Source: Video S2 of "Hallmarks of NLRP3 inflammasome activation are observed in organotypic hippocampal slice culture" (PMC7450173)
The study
The authors culture 400 µm hippocampal slices from 7-day-old mouse pups, which keep the three-dimensional tissue architecture, and test how microglia in them respond to a priming stimulus followed by stimuli used to activate NLRP3.

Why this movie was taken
To follow the inflammasome adaptor protein ASC live in the tissue. Slices come from transgenic mice expressing a fluorescent ASC–citrine fusion (green). Red is isolectin IB4–AlexaFluor 594, which primarily stains microglia in the central nervous system; blue is Hoechst (nuclei). Slices (days 3–7 in culture) were primed with LPS (1 µg/ml, 3 h), incubated with the dyes for 2 h, then given nigericin (10 µM), an NLRP3 activator, with no caspase-1 inhibitor. Single panel, confocal microscope at 37°. The printed clock runs from 0 to 90 min and counts from the start of imaging, about 10–20 min after nigericin; frames appear to be 2 min apart. Scale bar 20 µm (from the matching figure).

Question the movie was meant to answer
Does the ASC–citrine signal change after nigericin, and if so how, when and in which cells?

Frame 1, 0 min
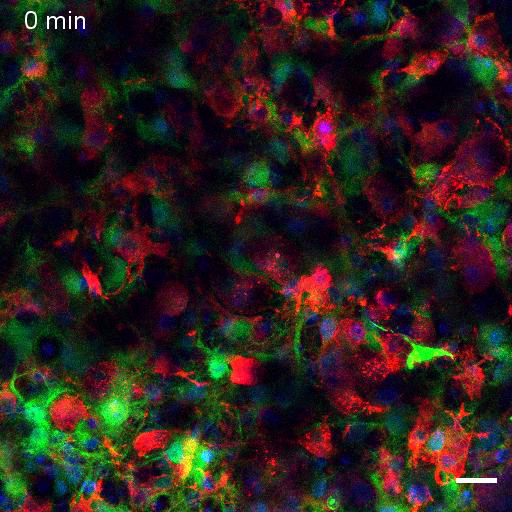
The slice is living hippocampal tissue in which microglia, the brain's resident macrophages, sit among neurons and other glia. LPS priming is known to act through TLR4 and NF-κB to raise NLRP3 and pro-IL-1β. Nigericin then lets potassium leave the cell, which triggers NLRP3. In macrophages, active NLRP3 seeds ASC into filaments that collapse into a single micrometre-sized speck, where caspase-1 is activated, matures IL-1β and cleaves gasdermin D, often killing the cell. ASC–citrine should therefore report assembly as diffuse protein gathering into one point. With caspase-1 uninhibited, cells are free to die afterwards.

At this first time point, already 10–20 min into nigericin, most ASC still appears soluble: the reporter fills cell bodies and processes, and I see no convincing speck in the cells that can be resolved. Expression varies widely. One angular cell with tapering processes is far brighter than its neighbours yet shows little IB4, so its identity is open; it could be a weakly stained microglial cell or another cell type expressing the transgene. IB4-labelled microglia are numerous, some rounded and others with short processes, which fits a reactive state, though slicing and culture could cause that as much as LPS. Many have little visible ASC–citrine, so a speck there might arise from a dim starting pool.

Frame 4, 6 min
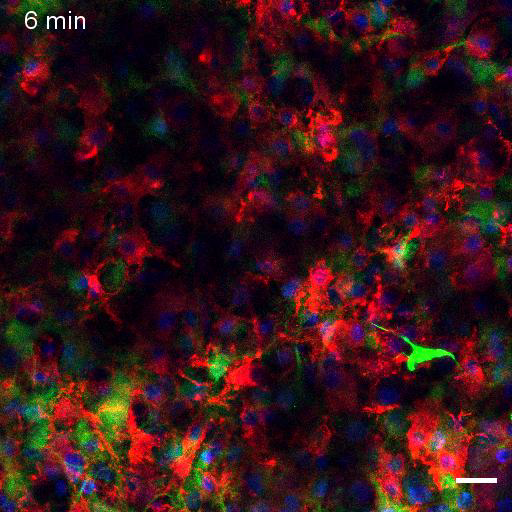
No inflammasome assembly is evident yet: ASC-citrine stays diffuse in the cells that can be followed, and no cell visibly gathers its reporter into a lasting speck. The very bright angular cell keeps its reporter throughout its body and processes, so its membrane has probably not ruptured; released soluble ASC should have dimmed it.

Many other cell bodies and fine ASC-citrine processes fade gradually, while IB4-labelled branches and additional nuclei appear among them. Because all three labels change together, the slice has probably moved through the focal plane, perhaps as the tissue swells or settles, so this fading cannot be read as ASC consumption or cell death. Some microglia may also be extending processes, but six minutes of changing depth cannot separate that from branches entering view. The rounded microglial profiles I linked to reactivity are weaker evidence than I suggested, since several give way to irregular, branched outlines as the plane changes.

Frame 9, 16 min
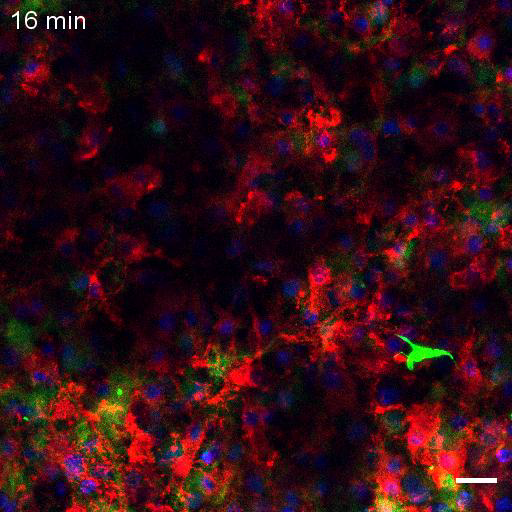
The first ASC specks are now forming, so the inflammasome adaptor is probably assembling in a few cells. By 8 min a compact ASC-citrine point, roughly 2–3 µm across, appears in the diffusely labelled area beside an IB4-positive patch in the lower-left cell cluster. It was absent at 6 min and then stays in place through 16 min. Onset within one sampling interval followed by stability fits nucleated, prion-like ASC polymerisation known from macrophages. A second, smaller point appears at the left edge of this cluster at 16 min, and a faint candidate appears in the lower-right IB4-rich group from about 14 min. This staggered onset suggests each cell crosses its threshold separately.

The diffuse reporter around the first speck dims only in step with the tissue around it, so recruitment from that patch is not shown; the patch may belong partly to an overlapping cell that has not assembled. IB4 overlap suggests microglia without proving which cell owns the speck. The very bright angular cell still forms none, although its fine distal process fades from view.

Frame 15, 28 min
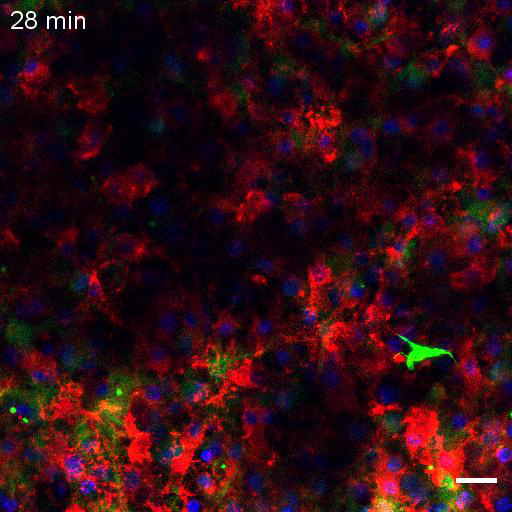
Inflammasome assembly is spreading cell by cell: ASC specks rise from about three to at least six. A bright speck forms at the far left of the lower-left cluster by 24 min, and another beside a nucleus further right in that cluster by 26 min. A smaller point beside a nucleus in the central IB4-rich group is visible from 18 min, and a few fainter points remain uncertain. Earlier specks persist, including the lower-right candidate, now more convincing. Neighbouring nuclei and IB4-labelled cells mostly hold position, so focal drift is a poor explanation for these onsets.

Abrupt, scattered onset followed by persistence supports separate nucleation in each cell, probably limited by local NLRP3 level or potassium loss. Some cells may already be losing their contents. IB4 label beside the 24-min speck falls by roughly a third within 4 min, and a cell-sized patch of diffuse ASC-citrine about 18 µm from the 26-min speck loses more than half its signal between 22 and 26 min. No speck lies inside that patch, so recruitment to an unseen speck, leakage and a local depth change all remain possible. Several specks lie in areas with little IB4, so their owners remain unproven. The bright angular cell keeps its shape and reporter, although saturation could hide a speck.

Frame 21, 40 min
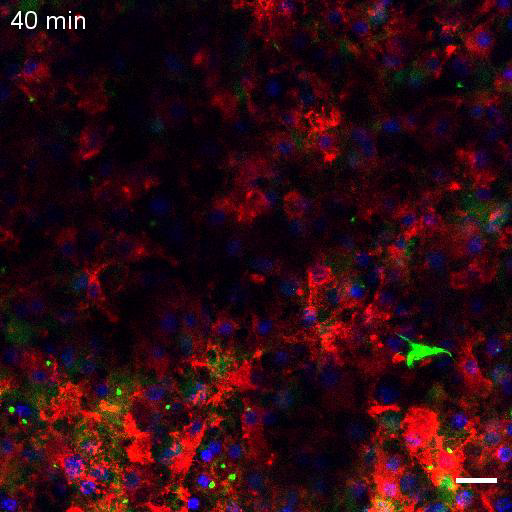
Inflammasome assembly is accelerating and spreading through the slice: clear ASC specks rise from about six to around sixteen. The clearest cases are two bright specks near an existing one in the lower-left cluster. At 30 min a speck forms in an IB4-positive rim against a nucleus, and by 32–34 min that rim and the diffuse ASC-citrine around it are largely gone while the nucleus stays and its Hoechst signal strengthens. At 32 min a second speck forms in an IB4-positive patch, and that patch is gone by 34. This links assembly to IB4-positive, probably microglial, cells. Losing both soluble ASC and surface label within 2–4 min fits pyroptotic rupture, although no marker here reports membrane integrity.

Smaller points appear in sparser tissue toward the top from about 36 min, and one beside an IB4-labelled cell at 38 min, so competence is not confined to the ASC-rich clusters. Five or so more appear together at 40 min, one on the edge of a rounded IB4-positive cell in the lower-right group; nuclei barely move, so most are probably real onsets.

Older specks persist with little displacement. Scattered onsets still favour cell-autonomous thresholds, although signalling between neighbours could contribute to the local group. The bright angular cell stays filled but has begun to dim slightly.

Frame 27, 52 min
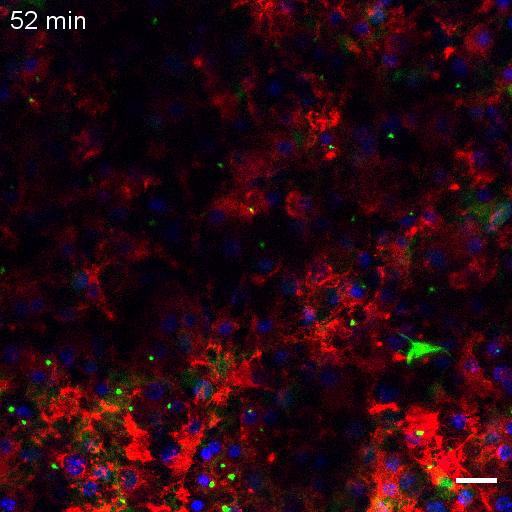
Inflammasome assembly now reaches well beyond the clusters, with ASC specks roughly doubling to about thirty. New points arise separately: one in sparse upper tissue at 42 min, one in the central IB4-rich group that is bright by 46, then several more between 46 and 52 min. IB4 label drops abruptly beside some of these within about 2–4 min.

In the lower-right group, the rounded IB4-positive cell that gained a speck at 40 min seems to fail next. Between 42 and 46 min, diffuse ASC-citrine over this cell-sized area falls by about 70%, its Hoechst-stained nucleus fades, its smooth outline gives way to a spiky one, and the speck itself dwindles. Loss of the speck as well argues against simple recruitment. Rupture and displacement is the likeliest reading, with local depth change as the alternative; the branched IB4-positive profile left there may be its remnant or a second microglial cell uncovered beneath.

A speck about 3 µm across forms by 50 min within the adjoining swollen, strongly IB4-positive profile, clear evidence for assembly in a microglial cell. That profile showed little diffuse ASC-citrine beforehand, so condensation probably makes a dim pool visible. Many other specks still lack clear IB4-positive owners. Diffuse ASC-citrine dims across the lower-left cluster, through recruitment, leakage or bleaching. The bright angular cell loses about a third of its reporter without a visible speck.

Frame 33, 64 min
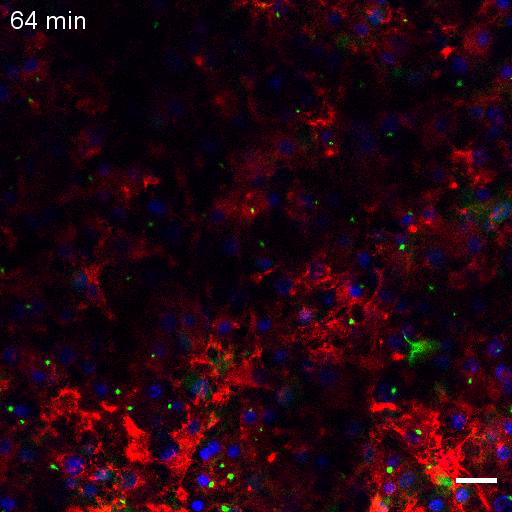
Inflammasome assembly continues, and several assembling IB4-positive cells now appear to be failing. The swollen IB4-positive profile whose ASC speck formed at 50 min loses its smooth, filled outline from 54 min, and its IB4 label falls by about 40% by 58, while its speck and adjacent nucleus stay in place. Because these remain visible, depth drift alone is a weak explanation. A second lower-right cell repeats the sequence: a speck forms beside its nucleus at 56 min, and IB4 around it falls by about a third by 62. Loss within about 2–8 min of assembly fits caspase-1 and gasdermin D-driven pyroptosis, though no marker here proves membrane rupture. Known pyroptotic cells perforate their membranes and leave ASC specks behind (PMC9174887).

New specks still nucleate singly: one in a faintly diffuse area by 56 min, another against a nucleus at 58, another near a nucleus at 60. In the lower-left cluster, the diffuse patch that had coexisted with the first speck for over 40 min clears by 62, after a second speck appeared about 9 µm away at 52. That patch therefore probably belonged to the later-converting cell. Most older specks persist.

The bright angular cell keeps fading steadily, to about half its 52-min level, and loses its far process without condensing its reporter. Now that it is less saturated, a hidden large speck is unlikely; leakage, bleaching or a local depth change could explain the loss.

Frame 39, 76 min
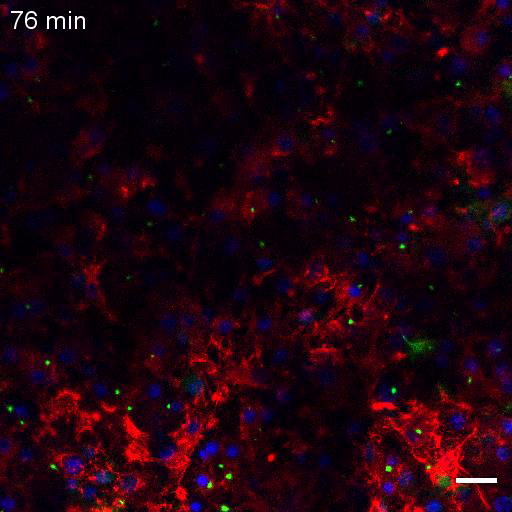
Inflammasome assembly has slowed to near a plateau: almost all bright ASC specks in the lower tissue at 64 min are still there at 76, and I see no convincing new large one. Most cells able to nucleate ASC under these conditions have probably done so, leaving little soluble pool elsewhere to condense. Specks in the lower-left cluster and beside the lower-right microglia barely move or shrink, consistent with stable ASC polymers that are not being cleared quickly. Specks in the upper tissue lose about a third of their brightness and a few vanish, but nearby IB4 and nuclear outlines change too, so depth shift explains this better than disassembly.

Diffuse ASC-citrine thins further in the central IB4-rich group without a matching new speck, favouring bleaching, leakage or focus over recruitment. At lower right, a strongly ASC-citrine-filled cell body at the base of the branched microglial profile loses about a third of its reporter between 74 and 76 min, faster than its earlier slow fading. The bright angular cell also keeps dimming, while one process remains; a small faint point in its body holds too little reporter to count as a full speck.

The branched IB4-positive profile keeps thick branches. No speck can be assigned to it securely, so its persistence says little about how microglia fare after assembly. I see no fresh collapse to strengthen the pyroptosis reading.

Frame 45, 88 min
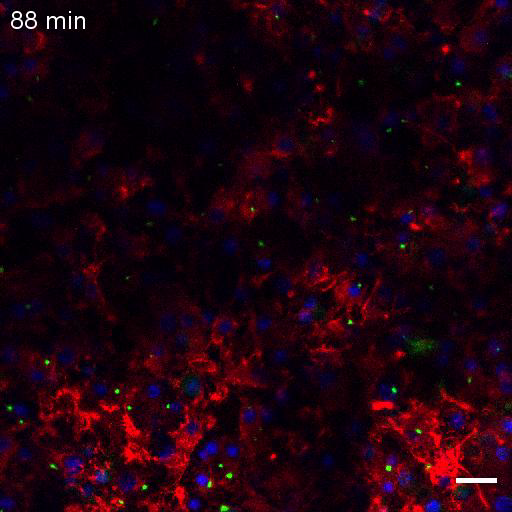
Inflammasome assembly is nearly complete but has not stopped. At 78 min a new bright ASC speck appears beside a nucleus in the lower-left cluster, where at 76 min there was only very weak ASC-citrine and an IB4-positive rim. The speck comes first: the rim is still there at 78, fades over 80–82 min and is largely gone by 84, while the nucleus and speck remain to 88. This order fits assembly followed by membrane loss, as expected for pyroptosis, though rupture is not measured. A few cells can still convert, even from a barely visible pool.

The ASC-rich cell body at lower right behaves differently. It loses virtually all its soluble reporter between 76 and 78 min, and a Hoechst-stained nucleus becomes clearer in its place. The loss is too abrupt for bleaching, and neighbouring IB4 and the nearest older speck hardly change, so sudden leakage is likely; no new speck appears there, although one outside the focal plane could be missed.

Most older bright specks barely move or shrink, so the polymers outlast the diffuse pool. Two diffuse patches at the right edge fade without comparable new specks, and the bright angular cell loses its remaining process and becomes a faint blur; leakage, bleaching or depth could explain these losses. One cell in the central IB4-rich group keeps reporter around its nucleus, so loss is uneven. The branched microglial profile at lower right still keeps branches, though its body looks clumpier.

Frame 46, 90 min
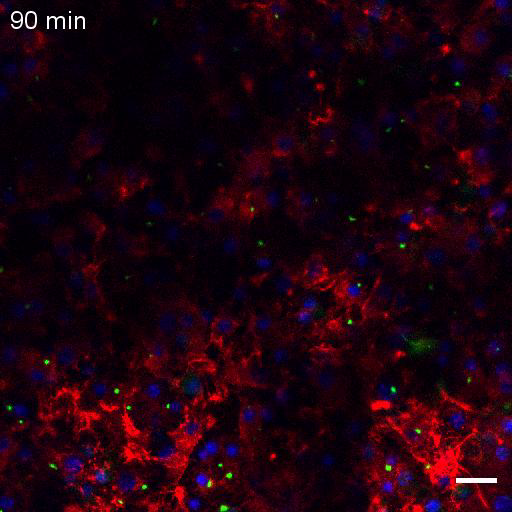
The system has not visibly changed in these last two minutes: the bright ASC specks all stay in place, no convincing new one forms, and the few tiny points that come or go are no larger than flicker. The speck that formed at 78 min in the lower-left cluster is still there beside its nucleus, so that conversion was real. The bright angular cell remains a faint diffuse patch with no dominant speck, and weak reporter still surrounds one nucleus near the lower-left cluster, so some soluble ASC remains unassembled.

Across the movie, ASC-citrine goes from mostly diffuse to scattered, lasting specks, with staggered onsets mainly between 8 and 60 min. This fits cells crossing an NLRP3 threshold individually after nigericin. IB4 label around new specks was steady before they formed, then fell by about a fifth within 4 min, against about 5% in equally labelled areas elsewhere. Many specks therefore probably arise in or against IB4-positive cells whose membranes then fail, although individual owners often stay unproven. Without an untreated or NLRP3-blocked slice or a membrane-rupture marker here, causation is inferred and pyroptosis remains probable rather than shown.

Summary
LPS priming is known to raise NLRP3. Nigericin-driven potassium loss then activates NLRP3, which seeds ASC polymerisation into one speck per cell, a platform for caspase-1. In this slice, ASC-citrine begins diffuse in cell bodies and processes (0–6 min). The first lasting speck appears by 8 min, followed by three or four at 16 min, at least six at 28, around sixteen at 40, thirty at 52 and forty at 64. New specks are then rare, although one bright one forms at 78 min. Staggered, abrupt onsets suggest that each cell crosses its own threshold. Most bright specks then stay in place to 90 min, so the polymer is stable. IB4 label around new specks is steady beforehand, then falls by about a fifth within 4 min, against about 5% in comparable areas. In several cells the IB4 outline breaks down 2–8 min after the speck while the nucleus and speck remain, which fits pyroptosis without proving it. Diffuse reporter fades throughout, through recruitment or leakage in some cells, with bleaching and slow depth drift also contributing.

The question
The movie clearly shows that ASC-citrine changes, and how and when: diffuse signal at 0 min gives way to a first clear speck (8 min), many scattered specks by 52 min, and a near plateau from 64 to 90 min. It answers "in which cells" only partly. Specks that form inside IB4-positive outlines (30, 32, 50 and 78 min), and the IB4 loss that follows specks generally, support microglia as owners. Other work also regards microglia as the main source of inflammasomes in the brain (PMC9426622). Still, many specks sit in areas with little IB4, and cell borders are unresolved. Without an untreated or NLRP3-blocked slice here, attribution to nigericin and NLRP3 rests on timing and other work. The first 10–20 min after nigericin were not recorded.

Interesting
The brightest ASC-citrine cell never visibly forms a large speck and fades gradually, by half between 40 and 58 min. A second ASC-rich cell at lower right loses nearly all its reporter at 76–78 min, also without a new speck in view. Abundant ASC may not suffice without upstream NLRP3, these cells may not be microglia, or the sudden loss may be rupture with a speck out of plane. The absence of a large speck in the brightest cell is fairly secure once saturation eases; the explanations are guesses. Test: image in depth, then stain the same cells for IBA1, GFAP, NeuN and NLRP3.

In the lower-left cluster, two specks form close to an existing one at 30–32 min. Neighbours may share priming, or a converted cell may promote others. Confidence is low with so few events. Test: spatial statistics on many slices, or laser-triggering one cell with extracellular ATP or ASC blocked.

IB4 loss follows assembly within minutes rather than preceding it, so these cells probably fail because they assembled, and their specks are left behind as lasting deposits. Confidence is high for the order, moderate for collapse and lower for pyroptosis. Test: live propidium iodide uptake, with caspase-1 inhibition or gasdermin D knockout, which should keep IB4 outlines and soluble reporter around the specks.

